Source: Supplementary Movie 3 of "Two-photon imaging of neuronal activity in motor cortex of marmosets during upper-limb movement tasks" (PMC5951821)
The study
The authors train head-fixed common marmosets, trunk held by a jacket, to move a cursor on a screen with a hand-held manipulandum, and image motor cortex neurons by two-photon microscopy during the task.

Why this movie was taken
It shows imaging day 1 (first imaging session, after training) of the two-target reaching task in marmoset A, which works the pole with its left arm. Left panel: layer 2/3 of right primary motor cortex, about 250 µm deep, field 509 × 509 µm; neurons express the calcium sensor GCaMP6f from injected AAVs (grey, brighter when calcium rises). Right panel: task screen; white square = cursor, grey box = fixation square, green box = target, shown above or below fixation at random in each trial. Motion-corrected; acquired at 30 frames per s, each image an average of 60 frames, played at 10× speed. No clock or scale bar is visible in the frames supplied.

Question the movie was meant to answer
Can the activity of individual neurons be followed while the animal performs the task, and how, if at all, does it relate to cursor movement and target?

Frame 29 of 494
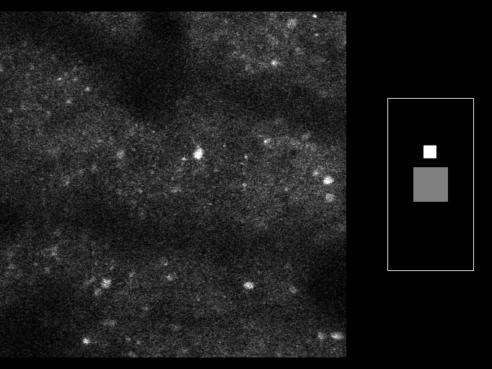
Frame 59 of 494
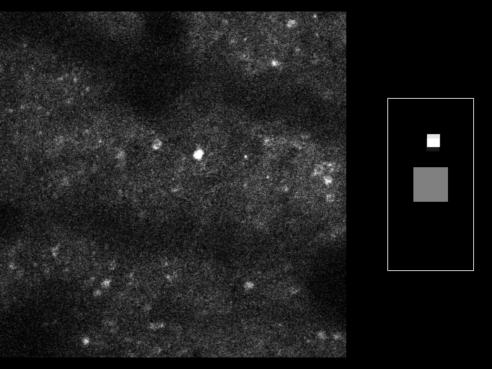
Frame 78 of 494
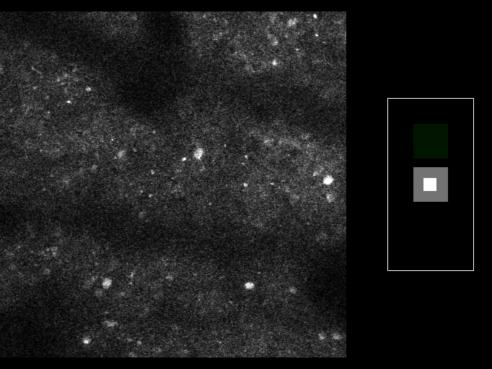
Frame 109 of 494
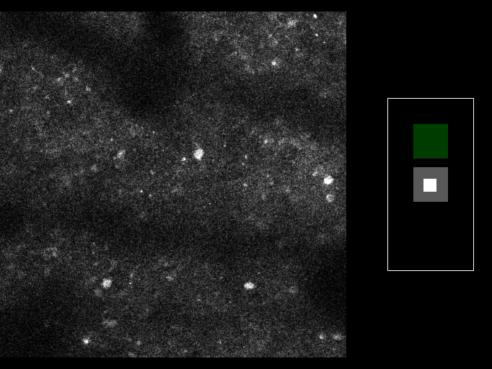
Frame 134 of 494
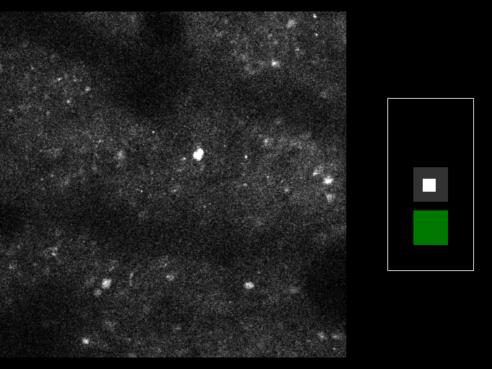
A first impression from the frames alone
Corner neuron may mark hesitation under a lower target. Seen: four of its five rises come while a lower target is on or as that trial ends. These are a 3 s hold that ends upward (21-28), a reach with a pause before entry (316-325), a delayed reach (406-416), and a 3 s hold that ends upward (487-494). It is dim on the two earlier downward reaches (137-147, 163-177), on the two quickly abandoned lower trials (369-375, 456-459) and on upper-target trials. Its own neighbour does not brighten, which argues against refocusing. Inference: movement direction alone cannot explain firing before both downward and upward movements. Withheld movement, decision conflict or delayed initiation could. The strong rise with no target (32-50) does not fit and may mean general readiness or arousal.

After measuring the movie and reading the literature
"Hesitation" neuron is the paper's lower-target example cell
A marmoset motor-cortex cell that seemed to flag hesitation is the paper's own example cell; in the first movie it brightened in only 4 of 11 lower-target trials, too few to show hesitation, and nine days later it brightened in 17 of 20 trials with either target.

The deciding tests cannot be run here: unaveraged single trials in number, muscle or arm recording, and a stop or delay signal. What the movies allow does not establish hesitation.

The rises are real: five in 165 s in one soma beside a level neighbour. But each image is a 2 s mean sliding by a third of a second, and calibration on Neuron 1 shows onsets appear 1.5-3 frames early. Corrected, the last rise starts at or after the upward push, not clearly during the hold. Two rises precede downward pulls, one precedes an upward exit by about a second, and the largest comes with no target and a still pole.

By trial, the cell rises in 4 of 11 lower-target epochs and 0 of 7 upper (p=0.12). Among lower ones, 3 of 4 slow and 1 of 7 quick show a rise (p=0.088), which leans towards the reader; without the last event it is 2 of 4 against 1 of 7 (p=0.49). The reader left out the longest lower hold, f46-58, which has no rise, although it starts on a decaying signal. The f316 pull starts at the same latency as two silent pulls.

Nine days later the cell rises in 11 of 12 lower and 6 of 8 upper epochs. Lower-reach onset sits about half a second before movement in 8 of 11 responding epochs. Later lower reaches give larger responses (rho=0.74, n=10), but that rests on three weak early reaches and is gone among the other seven (rho=0.24); upper reaches show none.

The paper singles out this cell as Neuron 2. Fig. 7b plots this stretch with all five rises; Fig. 7c shows a target-1 average starting about a second before movement, almost nothing for target 2 on day 1, and both on day 10. Selectivity in error trials was not analysed, so those rises are plotted but not discussed.

Against my own reading: two of four rewarded pulls are silent, lower preference is not significant in this movie alone, it largely goes by day 10, and three rises accompany no movement or an upward one. I infer, at about 65%, an intermittently recruited early-onset movement cell; the cause is untested. Early preparatory activity (PMC6112854) and population correlates of indecision (PMC4415122) are known in macaques. What remains new is an untested reading of three rises in one cell.

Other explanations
1. Hesitation, conflict or withheld movement (~10%). For: long-latency lower trials 3 of 4 versus short 1 of 7 (p=0.088); f408 precedes a late reach; day-10 lower reaches rho=0.74, p=0.015, n=10, with no such link in Neuron 1, the neighbour, speed or displacement. Against: falls to 2 of 4 versus 1 of 7 (p=0.49) if f490, at or after movement, is dropped; longest lower hold silent; f35 has no target; the f316 trial has the same latency (4 frames) as silent f134 and f161; the day-10 link rests on 3 reaches at 3 frames (5, 51, 63) and vanishes among the 7 at 4 or more (rho=0.24, p=0.60), and is absent for upper reaches (rho=-0.32).
2. Arousal, licking, reward expectancy, grip or trunk movement driving all the rises (~13%). Not recorded; cannot be excluded. Fits f35 best.
3. Chance timing of five rises, no stable task relation on day 1 (~10%). For: trial tests not significant. Against: the paper's trial average.
4. Focus, neuropil or display artefact (~2%). Steady neighbour, raw trace in Fig. 7b. Averaging distorts timing only.

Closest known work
Nearest: PMC5951821 (opened, source). Same cell and same trace; the paper stops at direction selectivity. Left as new: only the reading of three rises outside successful reaches, which is untested.
PMC4415122 (opened): hesitation and indecision decoded on single trials from macaque PMd/M1 populations in a free-choice task; hesitation had no obvious correlate in the decoded choice. Same idea; differs in species, method, task, and population rather than one cell.
PMC6112854 (opened): preparatory activity precedes self-initiated and non-delayed reaches and grows before movement, arguing for preparation over suppression. Same early onset; macaque electrophysiology.
PMC6155270 (opened): PMd in a reach task with explicit stop signals, absent here.
PMC6586876 and PMC6120937: abstracts only.

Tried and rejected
- Artefact (focus, background, repeated frames): rejected.
- Uncorrected timing: rejected; offset 1.5-3 frames, depends on the onset rule.
- Day-1 trial tests: lower versus upper p=0.12; long versus short latency p=0.088, 0.19 or 0.49 depending on inclusion; rewarded versus failed p=1.0. None significant; all underpowered.
- Day-10 latency versus amplitude: lower rho=0.82 (n=12), 0.74 (n=10) after cleaning, 0.24 (n=7) without the 3-frame reaches; upper -0.32 (n=7).
- Cell not special for lower-target timing: of 11 spots with at least 3 onsets, others reach 5 of 7, 4 of 5 and 3 of 4.

